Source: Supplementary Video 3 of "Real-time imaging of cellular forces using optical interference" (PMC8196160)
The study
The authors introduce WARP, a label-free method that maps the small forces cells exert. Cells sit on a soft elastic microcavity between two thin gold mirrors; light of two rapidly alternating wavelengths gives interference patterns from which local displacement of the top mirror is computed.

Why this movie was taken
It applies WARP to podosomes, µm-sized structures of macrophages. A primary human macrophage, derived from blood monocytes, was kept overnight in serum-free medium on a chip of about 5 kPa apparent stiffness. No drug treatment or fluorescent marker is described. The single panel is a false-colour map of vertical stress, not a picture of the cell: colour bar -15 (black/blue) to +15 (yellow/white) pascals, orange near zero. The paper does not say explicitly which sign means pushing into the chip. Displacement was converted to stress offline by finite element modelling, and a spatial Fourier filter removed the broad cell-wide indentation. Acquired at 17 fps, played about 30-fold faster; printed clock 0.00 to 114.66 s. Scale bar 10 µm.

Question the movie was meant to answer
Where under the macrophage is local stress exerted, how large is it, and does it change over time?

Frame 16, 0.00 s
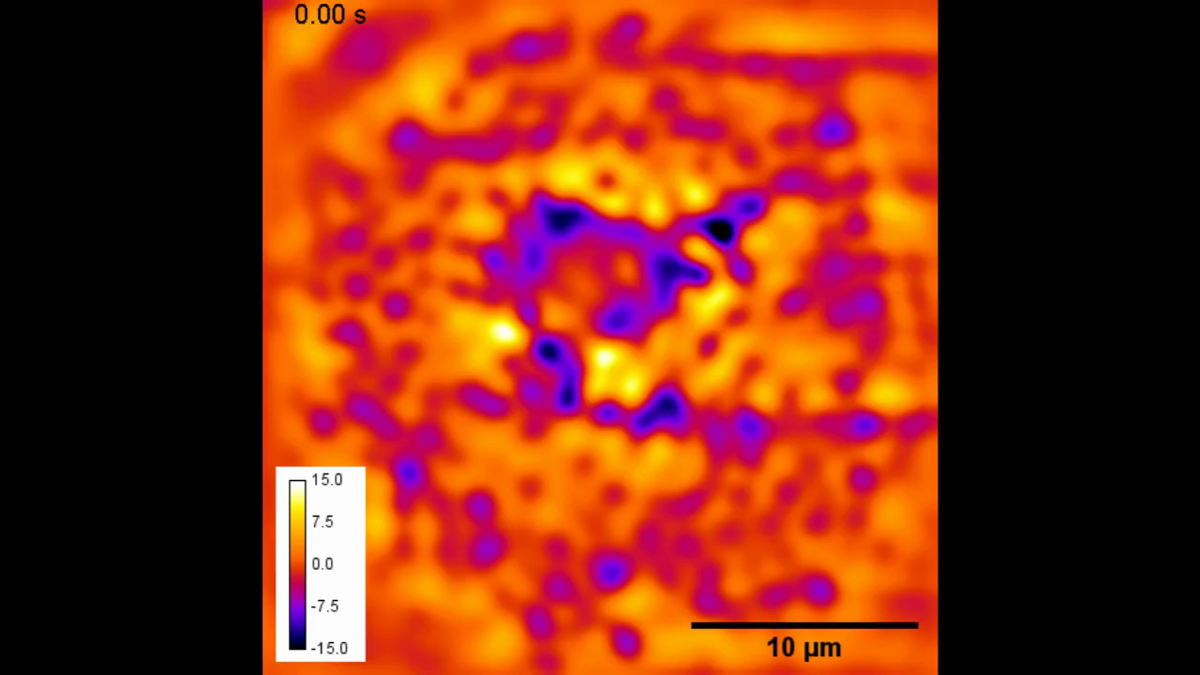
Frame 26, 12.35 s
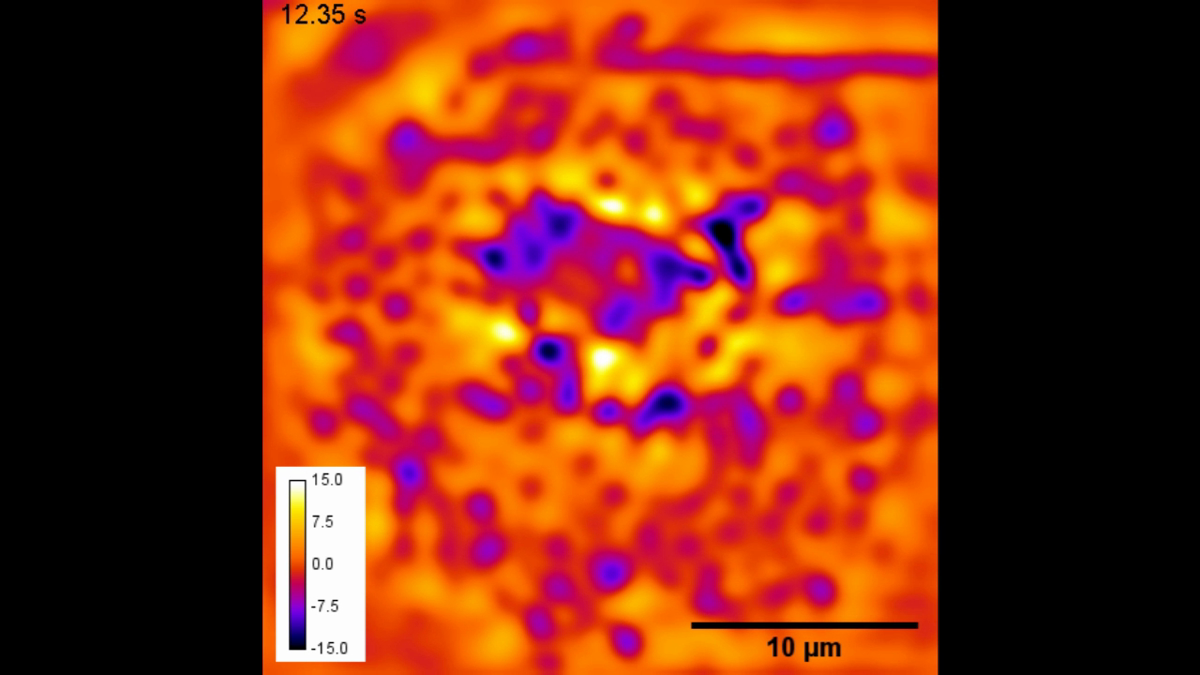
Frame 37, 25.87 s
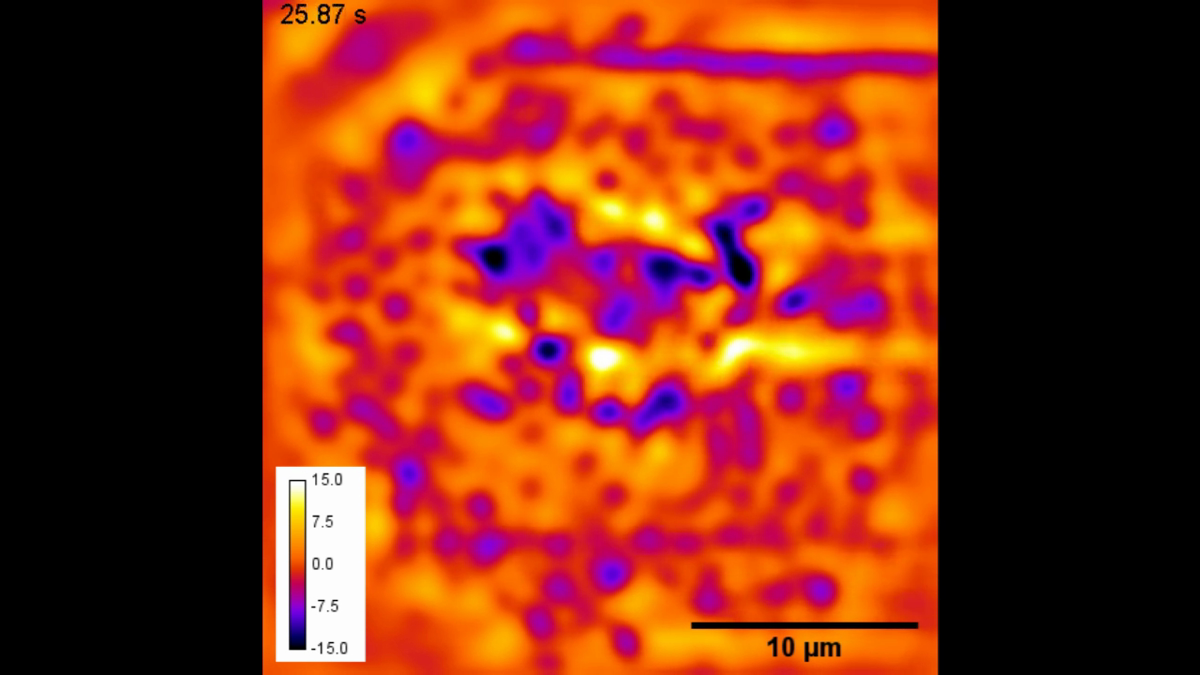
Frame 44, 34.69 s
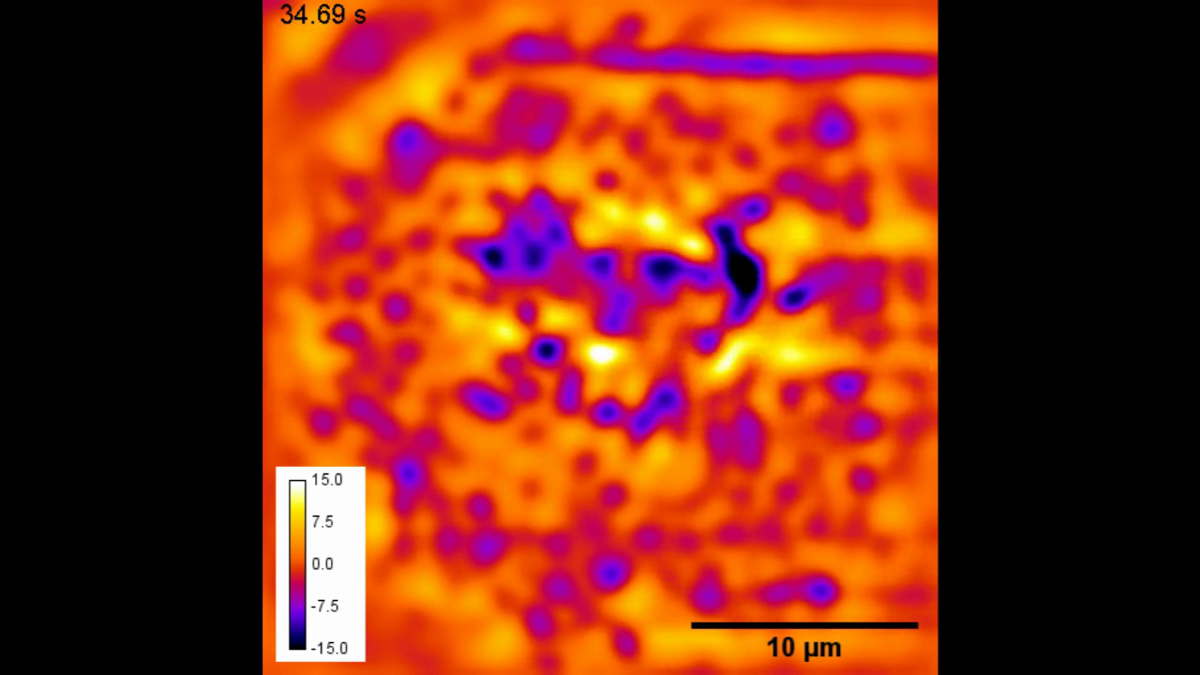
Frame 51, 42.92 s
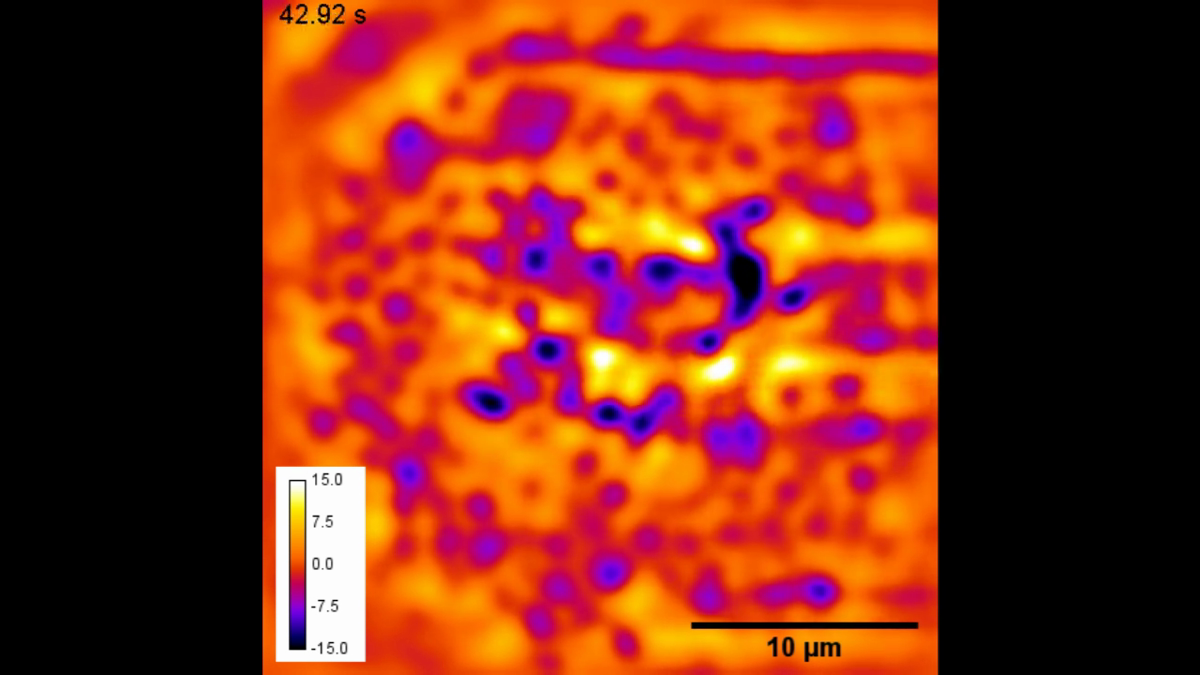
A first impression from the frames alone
Loading travels down the dominant chain site by site, like a front of roughly 0.1 µm/s. Seen: the peaks saturate or strengthen in spatial order. The top lobe is strongest at 0 s, the middle lobe saturates by about 17 s, the next peak down loads at about 29-35 s, and the lowest peak at about 36-42 s. The lower-edge patch follows from about 55 s, and its far end is deepest at about 85-91 s. The path is about 9-10 µm, giving roughly 0.1 µm/s. Each site stays nearly in place, so the loading moves rather than the structure. The notes describe a shift of load across the network but not an ordered front along one chain. Inference: a travelling wave of actin assembly or actomyosin tension may activate existing podosomes in turn. Established: travelling actin waves of this general speed are known in other cells. Caution: the lowest peak and the upper end of the patch lie in strips that jump by analysis error, so their onset times are the least secure.

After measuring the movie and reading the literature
Pushing spreads between macrophage podosome spots, one case
In the one macrophage filmed, four neighbouring and nearly fixed spots along about 4 µm began to push harder in order over about 35 seconds, but the claimed onward march to the cell's lower edge is not an orderly front, and its two sharpest steps are partly or mostly image-analysis jumps.

Limits first. This is one cell, one chain and one event, with no actin or myosin marker; repeats cannot be tested. The order of peak load also failed in two of four ways of correcting the rows.

A macrophage presses on its substrate through many small spots, which the authors identify as podosomes. The first reader saw pressing travel down one chain of seven such sites at about 0.1 µm/s. I converted colours to pascals and followed each site.

Four of the seven hold up. Over about 4 µm the upper sites rise in order, at 2, 12, 28 and 37 s, and that order survives all four row treatments. Their maxima stay near fixed positions, though the middle one drifts about 0.7 µm. Speed depends on the measure, from 0.07 to 0.14 µm/s. The top site was loaded before filming began, and the upper three are clipped for much of the movie. A same-row contrast measure did not give the order.

The other three do not continue the front. Two switch on in steps of -8.9 and -10.8 Pa while their rows step by about -6 and -5 Pa at the right edge; the supplement describes such streaks as mode jumps, and Supplementary Video 2 shows them. The far end of the lower patch rises before or together with its near end. A stretch near 8 µm never loads, and nearly all sites unload together after about 95 s. This is spreading with shared release, not a travelling pulse.

Why the load spreads is inference. The paper's displacement panels show a wide indented patch moving right and then down. Off the chain, load on the left falls as load on the right rises, which fits a broad shift; yet those surroundings show no top-to-bottom order, and 0 of 40 four-site paths away from the chain are ordered. So a broad shift explains why the chain loads, but not fully why it does so in sequence. I give the broad shift about 45%, a local activity front 30%, analysis error 15% and chance in a chain picked by eye 10%.

The source paper displays the shift at 25 s intervals and mentions oscillation and podosome movement; I found no order or speed in what I read. The nearest opened work, PMC10202956, describes wave-like podosome coordination in dendritic cells by fluorescence. What is left as new is a single, tentative force-map example in a macrophage.

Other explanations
1. An activity front that loads fixed podosomes in turn (actin supply, polymerisation or actomyosin), about 30%. For: A-D onset order in 4 of 4 row corrections and order confined to the chain, near-fixed maxima, speed near known phagocyte actin waves. Against: order fails beyond D, peak order fails in 2 of 4 corrections, no trailing edge, no actin or myosin channel.
2. Row-wise mode jumps as the full account, about 15%; as a contribution at E and F almost certain. For: shared time and sign with row streaks that start inside the network, similar streaks in Supplementary Video 2, peak order sensitive to correction. Against for A-D onset: survives every correction.
3. Chance order in a chain picked after viewing, about 10%. Random 5-site paths give |rho| of at least 0.9 in 5%, shuffled 2.2%; 4-site paths are monotone in peak time in 3.4%, against 9.7% for shuffled times. With chain sites in the pool 23 of 222 are monotone, all touching the chain. None of these is a valid p value, since the chain was chosen by eye and neighbours are correlated.
Overlapping: the paper's spatial Fourier filter removes broad indentation; filter remainder could mimic part of any of these. Unfiltered data are not available.

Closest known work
Nearest: PMC10202956 (Gong 2023, opened, passages). Same: podosome oscillations coordinated in a wave-like way, length scale about 3 µm, core height and force modelled. Differs: dendritic cells, LifeAct fluorescence, period about 400 s, random damped waves, reduced on soft substrate. Left as new: a measured vertical-force example in one macrophage.
PMC5062568 (Meddens 2016, opened, passages): travelling actin and vinculin patterns across podosome clusters, correlated to 6-8 µm; dendritic cells, fluorescence, no force found in passages read.
PMC9189428 (opened, passages): cell-scale indentation in monocytes, attributed to network contraction and buckling, in addition to podosome protrusion; no travelling load found in passages read.
PMC12111861 (review, opened, passages): macrophage actin rings expand at 2.4 µm/min (0.04 µm/s), period 166 s; Dictyostelium and HL-60 waves 6 µm/min (0.1 µm/s).
PMC7140849 (abstract only): theory of basal actin waves and podosomes.
Proag 2015, cited in PMC9189428, was not found in the searches, so it could not be compared.

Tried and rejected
Needed but impossible here: more cells, actin or myosin marker, unfiltered and unclipped data. Came out against: peak order A-D after full row correction (2 of 4); same-row prominence order; top-to-bottom order in off-chain surroundings. Rejected: one speed for all 7 sites (0.09-0.2 µm/s by sites kept); a passing pulse (sites stay loaded); one network-wide front (rho 0.06). Subtracting the raw right-edge median over-corrects, so a check used temporal change only and three variants.

